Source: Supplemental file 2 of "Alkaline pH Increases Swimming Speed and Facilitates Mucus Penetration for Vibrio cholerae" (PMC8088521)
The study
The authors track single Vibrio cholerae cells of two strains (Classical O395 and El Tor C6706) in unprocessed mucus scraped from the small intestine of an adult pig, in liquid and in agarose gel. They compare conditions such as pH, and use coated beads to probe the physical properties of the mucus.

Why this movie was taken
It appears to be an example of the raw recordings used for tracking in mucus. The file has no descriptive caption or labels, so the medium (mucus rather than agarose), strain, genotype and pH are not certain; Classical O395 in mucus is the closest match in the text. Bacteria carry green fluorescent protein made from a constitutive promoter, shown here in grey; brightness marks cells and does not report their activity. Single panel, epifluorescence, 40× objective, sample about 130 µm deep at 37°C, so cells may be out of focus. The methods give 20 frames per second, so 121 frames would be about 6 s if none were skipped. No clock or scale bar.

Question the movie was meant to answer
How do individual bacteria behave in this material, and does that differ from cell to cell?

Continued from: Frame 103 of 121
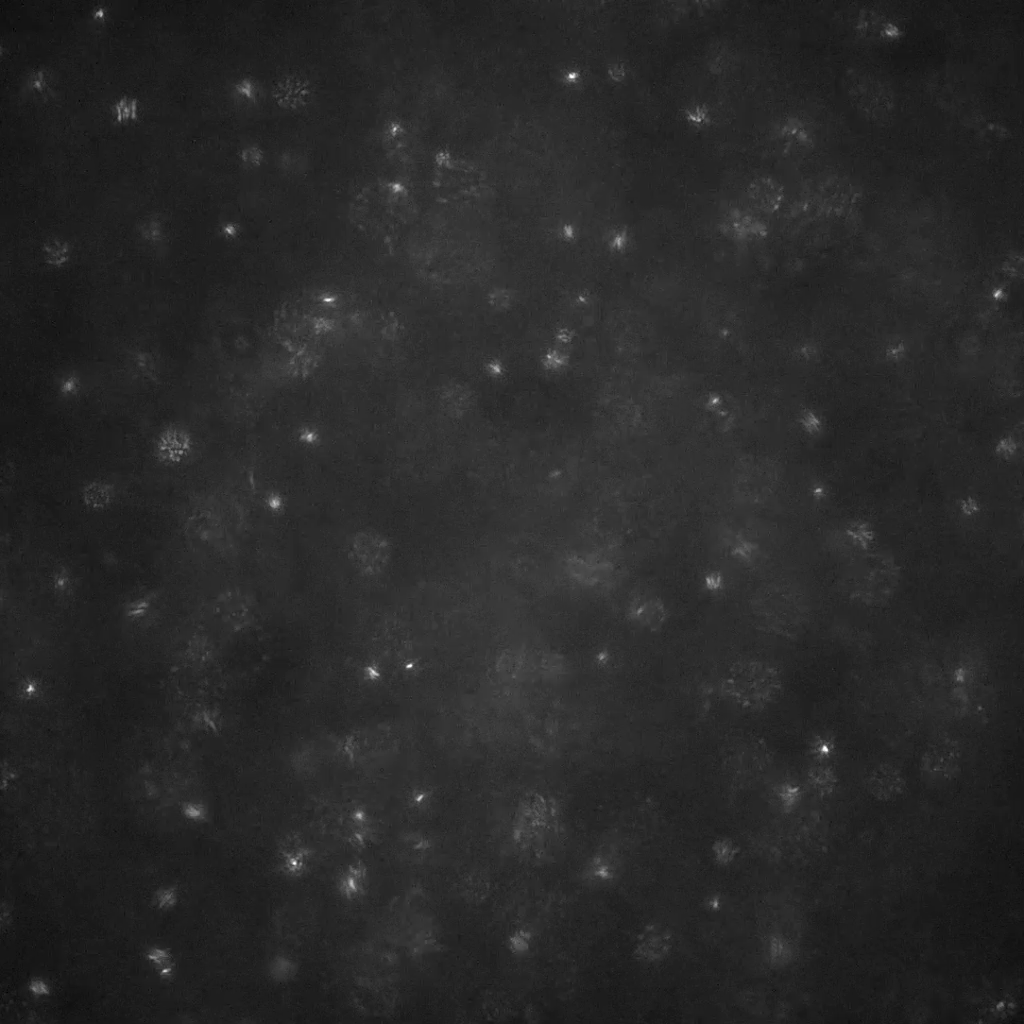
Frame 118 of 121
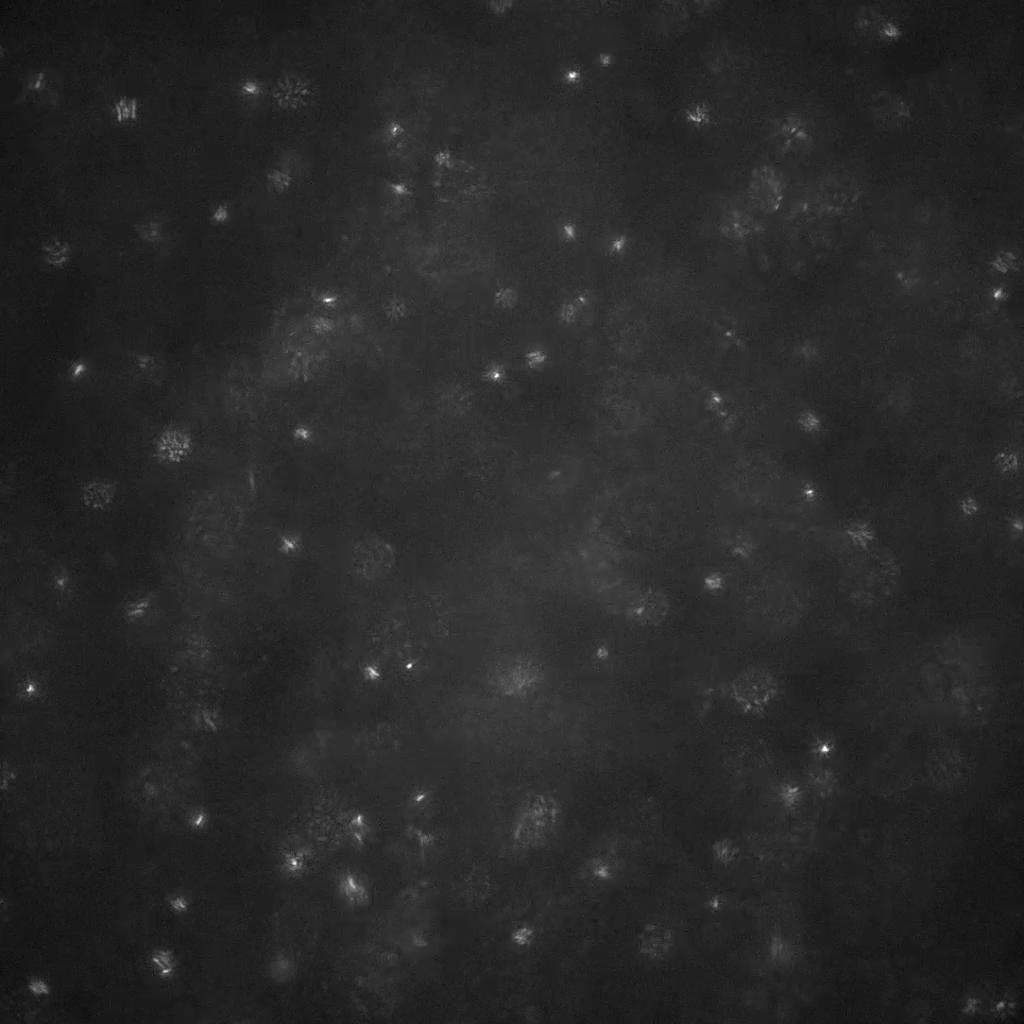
Vibrio cells a few body lengths apart keep moving on independent schedules. Left of centre, the cell that had probed forward now retraces its path, with a near-stop early on, and covers about five focused widths in about 0.6 s at 20 recorded frames per second. This carries it back close to where it first set out, so its excursion has gained almost no ground. It is probably moving to and fro in one corridor, by motor reversal or pushed back by elastic mesh. To its upper left, another advances in the first half and then stays put, as if caught. Just above centre, two adjacent cells barely move at first, then leave in different directions near the end: one edges sideways toward a held cell, the other makes a late jump. Shared flow cannot produce these tracks; release or motor reversal could.

At the right, a compact cell spreads into a broad patch while a nearby cell stays sharp, so it probably moved in depth. Many others still keep position and speckle. Individual cells therefore differ, and some switch state, but GFP alone cannot separate local mesh structure from adhesion or motor activity.

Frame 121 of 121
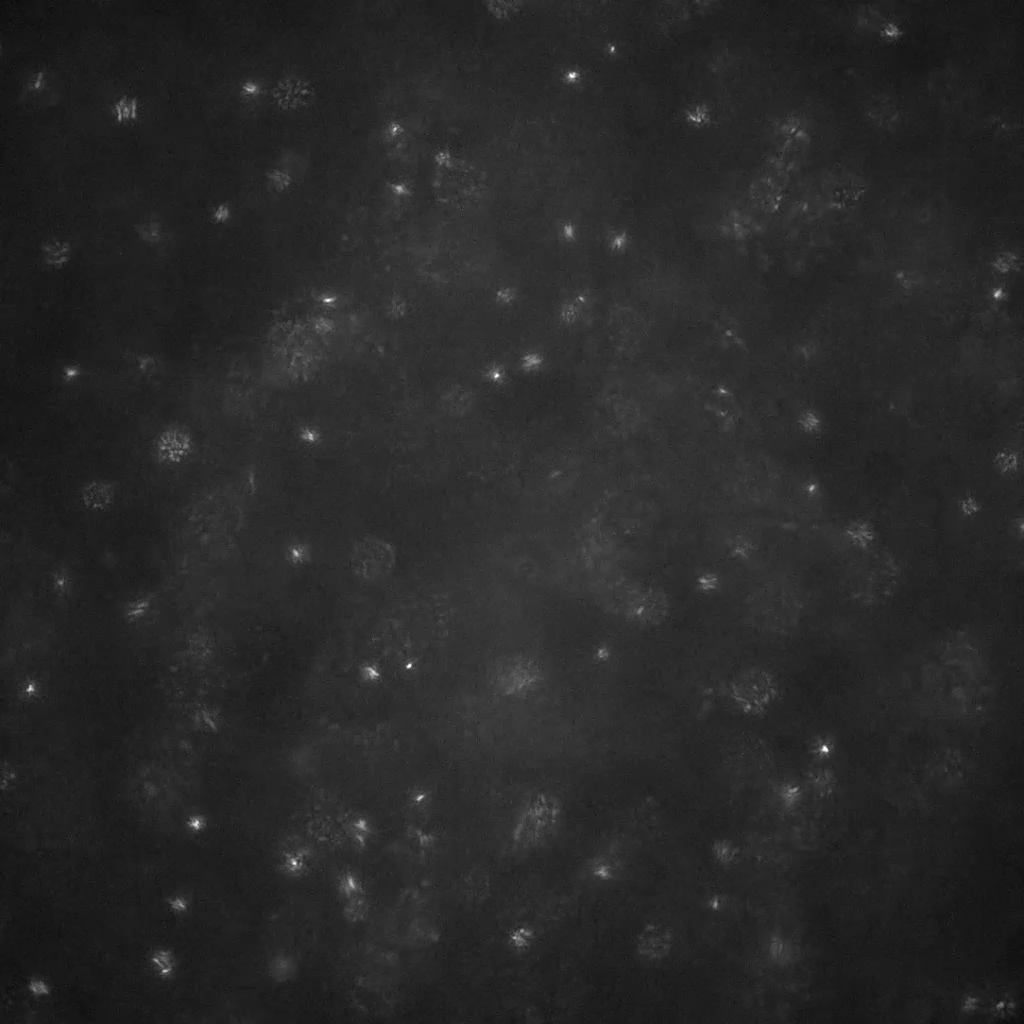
The Vibrio population ends in the same mixed state, with some cells held and others advancing independently. Over about 0.15 s, at 20 recorded frames per second, two cells left of centre shift the same way, though by different amounts, while a cell near the left edge moves the opposite way and one near the top edge travels obliquely upward. The larger of the two shifts belongs to the cell retracing its path, which is now slightly past the place it left two seconds earlier. Just above centre, the cell edging toward its held neighbour keeps approaching as that neighbour stays put. Self-propulsion through separate local openings explains this better than shared flow.

In the lower left, a blurred patch slides out from beside a sharp cell that barely moves. It is probably a second bacterium leaving at another depth, perhaps along a passage the first cannot use. A cell nearby turns with little travel, as a tethered or caged cell might.

So cells do differ, but about five seconds cannot show whether those fixed throughout are trapped, adherent or non-motile. A non-flagellated mutant and beads in the same mucus would help separate these.

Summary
Vibrio cholerae probably crosses this material by flagellar propulsion through a patchy mesh, alternating between travel, arrest and retreat. Every sixth frame repeats the one before, so the movie covers about 5 s if recorded at 20 frames per second. By 0.6 s (frame 16), most cells held position while a minority moved in different directions beside them; with almost no shared shift, this argues against drift. By 1.1 s, movers were taking short steps, one had gone out and back, and held cells had begun to move. By 1.75 s, a paused cell had turned and set off on a new course; by 2.35 s, others had moved and stopped again. One cell made a sustained return run up to about 3 s. From about 3.4 s, a cell at the right turned, ran fast, reversed and came back along nearly the same line. At about 4 s a cell passed a stationary neighbour, and by 5 s another had retraced its whole excursion. The population was still mixed, with some cells fixed throughout. Movement in depth was recurrent. Trapping by mucin explains the arrests well, and swimming alternating with stalls is known for this species in agar gels [PMC13554207], but adhesion or motor pauses could also produce them.

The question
The movie answers this partly. It clearly shows that behaviour differs from cell to cell: of 50 brighter spots followed almost throughout, 29 stayed within about one focused width of their usual place and 14 strayed more than two, a sample that misses many fast or defocusing cells. Frames 88–103 show one cell curving past a stationary neighbour. It also shows that single cells change behaviour: frames 16–28 show a held cell getting free, frames 43–58 starts and stops, and frames 73–103 a nearly still cell running and reversing. The movie does not show why. GFP reveals neither mesh, flagella nor motor activity, depth movement is unmeasured, and five seconds is too short to call a fixed cell permanently trapped. The medium and strain are also uncertain, and there is no scale bar or comparison condition.

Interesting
1. Some held cells change tilt with little travel (frames 16–28, 73–103). They may be tethered or caged with working motors. The turning is fairly secure, its cause uncertain. Label flagella and compare with a non-motile but flagellated motor mutant; turning that persists would point to Brownian rotation.

2. Retreat does not have one outcome. The cell left of centre went out and came all the way back (frames 73–121), and the fast cell at the right also returned (frames 82–103), whereas the cell left of upper centre reversed and then went well beyond where it began (frames 18–73). Reversals may therefore both free cells and send them back over old ground. Confidence is high for the tracks, low for the function. Compare escape rates in a mutant locked in one direction of motor rotation, and image flagella to separate reversal from elastic rebound.

3. Passage and arrest occur within a few cell widths (frames 88–103), suggesting pore-scale variation or differences between the cells themselves. Confidence is moderate for the contrast, low for its source, because the swimmer began at a different depth. Track cells in three dimensions with labelled mucin and beads, and ask whether successive cells stall in the same places.

